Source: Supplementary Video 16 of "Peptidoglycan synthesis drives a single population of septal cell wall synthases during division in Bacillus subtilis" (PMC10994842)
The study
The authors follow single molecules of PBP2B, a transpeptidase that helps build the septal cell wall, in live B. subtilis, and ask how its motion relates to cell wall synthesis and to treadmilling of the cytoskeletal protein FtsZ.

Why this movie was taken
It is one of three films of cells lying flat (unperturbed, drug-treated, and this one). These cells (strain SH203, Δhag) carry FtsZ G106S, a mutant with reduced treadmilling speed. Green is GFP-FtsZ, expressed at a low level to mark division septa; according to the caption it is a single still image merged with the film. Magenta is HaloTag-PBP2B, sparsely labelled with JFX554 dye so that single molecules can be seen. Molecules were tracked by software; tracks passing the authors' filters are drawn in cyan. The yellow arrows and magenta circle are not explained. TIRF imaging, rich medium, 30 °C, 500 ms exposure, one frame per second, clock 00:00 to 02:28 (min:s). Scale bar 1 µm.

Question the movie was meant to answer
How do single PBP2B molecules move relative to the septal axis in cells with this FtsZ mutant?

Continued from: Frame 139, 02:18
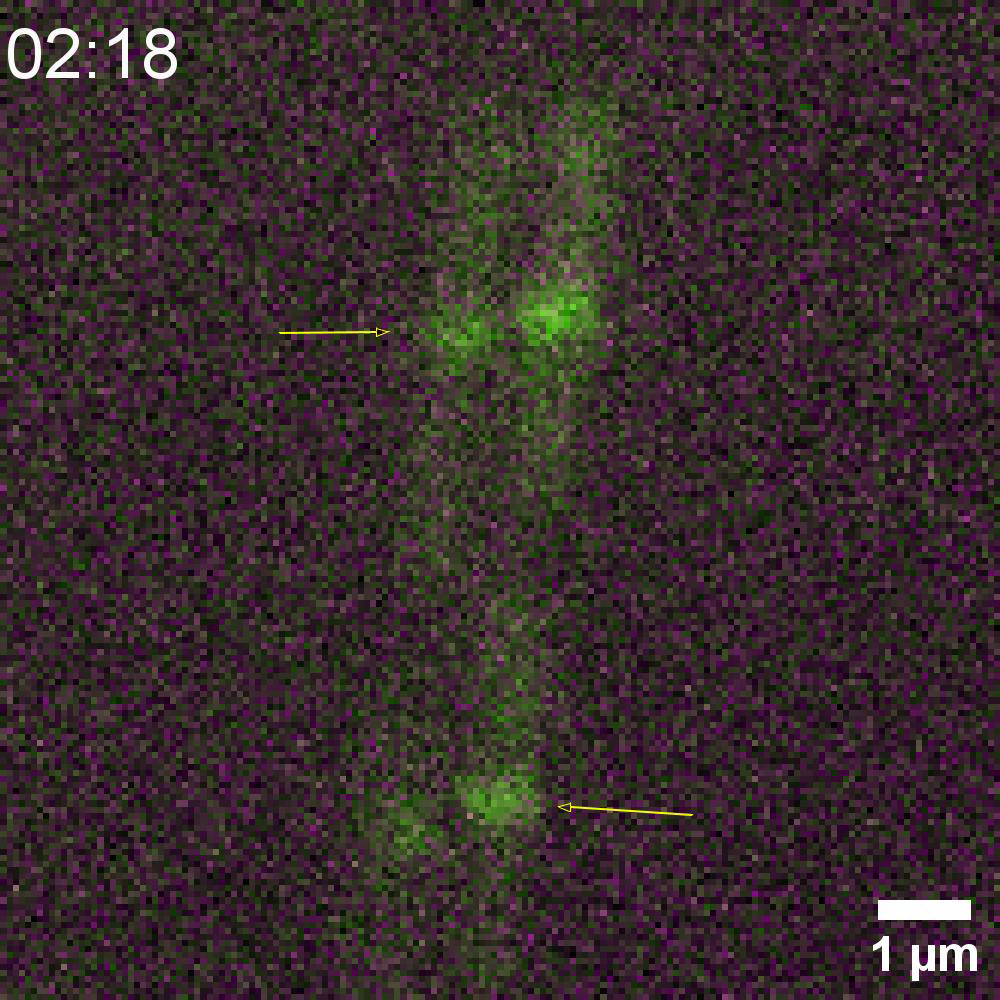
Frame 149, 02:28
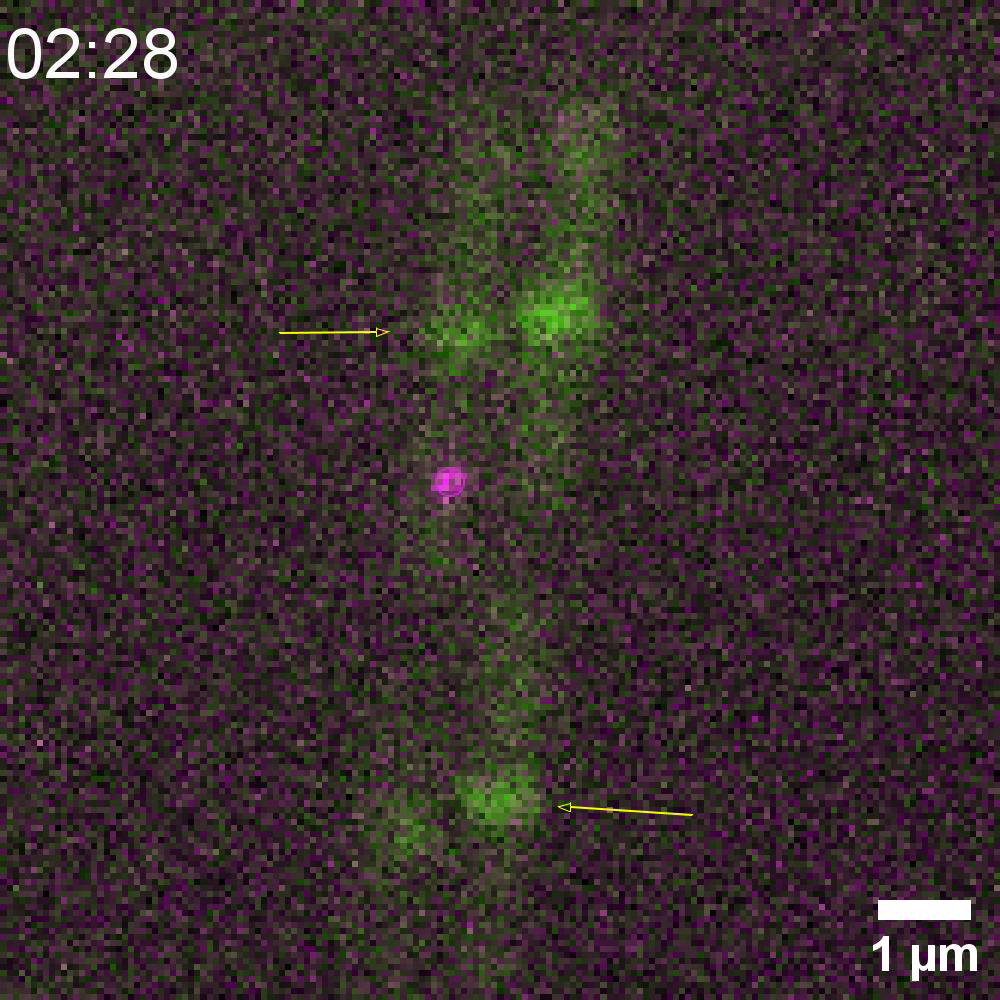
A PBP2B molecule, or a small group, is wandering slowly in the membrane between septa, without being captured. It becomes visible in the upper arrowed cell at 02:19, about 1.7 µm from the septum. It drifts roughly 0.5 µm by 02:22, obliquely toward the cell's side and farther from the septum, then returns by 02:28 to within about 0.1 µm of where it started. These reversals suggest diffusion rather than directed motion. Its apparent diffusion coefficient, roughly 0.008 µm²/s, is below my earlier 0.03 estimate, so transient interactions or crowding may slow it. Its dimming by 02:28 does not reveal how the visit will end.

Its arrival shows that labelled PBP2B was not exhausted, weakening bleaching as a full explanation for the preceding quiet spell. The septa still hold no clear molecule.

Overall, PBP2B moved slowly, near 9–14 nm/s, along both arrowed septa: one way at the upper, and out, back and out again at the lower. Off-septal molecules mostly wandered. A handful of runs beside still FtsZ cannot decide between synthesis and treadmilling; that needs comparison with the other strains and treatments.

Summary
These *B. subtilis* cells hold FtsZ at two pairs of neighbouring septa, where PBP2B crosslinks new wall from the membrane. A PBP2B molecule, or a small group, was bound at the lower arrowed septum from 00:00. It crept about 0.37 µm along the septal axis by 00:34, roughly 11 nm/s, then dimmed. The signal then slid back about 0.17 µm by 00:49, at a similar speed, and ran outward again by about 0.2 µm from 00:52 until lost by about 01:08. At the upper arrowed septum, PBP2B moved opposite to the lower run's first direction from about 00:26 to 01:18, covering about 0.45 µm near 9 nm/s, with a slowdown around 00:44–01:00. It was gone by 01:24. Off the septa, PBP2B wandered and reversed in larger steps, as at 00:57–01:04 and 02:19–02:28. No arrowed septum clearly recaptured a labelled molecule after 01:24. Slow directed motion was therefore seen only at septa, probably because partners there hold PBP2B, but its driver stays unresolved.

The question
Partly answered. In these FtsZ G106S cells, PBP2B at both arrowed septa moved slowly along the septal axis, at about 9–14 nm/s, one way at the upper septum and with two turns at the lower. The track at 00:38 shows the first lower run; spot positions at 00:34, 00:49 and 01:07 show the return and second run. The spot and track at 00:38, 01:00 and 01:20 show the upper one. Off-septal molecules showed no lasting axial bias. The two companion films show slow accepted tracks of similar length: about 0.4 µm in roughly 40 s in unperturbed cells, and about 0.35 and 0.25 µm in roughly 45 and 30 s with PC190723, which inhibits FtsZ treadmilling (PMC8079713). That hints that normal treadmilling is not needed for this slow motion. A handful of tracks cannot give a speed distribution, and foreshortening at the curved cell side may lower apparent speed. FtsZ is a still image here, so this film cannot itself identify the driver.

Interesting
1. PBP2B seems to reverse at one septum. The lower signal went out, back and out along the same path at similar speeds. A continuous position favours one complex, but a second molecule could have taken over during the dim spell; confidence is moderate. In *Staphylococcus aureus*, some septal wall synthases also switch circumferential direction (PMC10994846). Brighter labels in vertically held cells would show whether one molecule turns.

2. Septal speed was uneven: the upper run slowed around 00:44–01:00, and the lower signal stood still for a few seconds near each turn. PBP2B may pause when substrate or a partner is missing, but foreshortening could explain the upper case. Confidence is low. Longer-lived dyes, vertical imaging and altered lipid II supply would test it.

3. The unarrowed upper septum had the strongest FtsZ band yet showed only brief PBP2B contacts (00:20–00:25, 00:37–00:39, 01:43–01:44, 01:49, 01:55–01:56, 02:01–02:02). FtsZ abundance may not set capture; septal age or free divisome sites might. Sparse labelling makes confidence low. Dwell times could be compared with septal diameter, FtsW abundance and fluorescent D-amino acid incorporation.

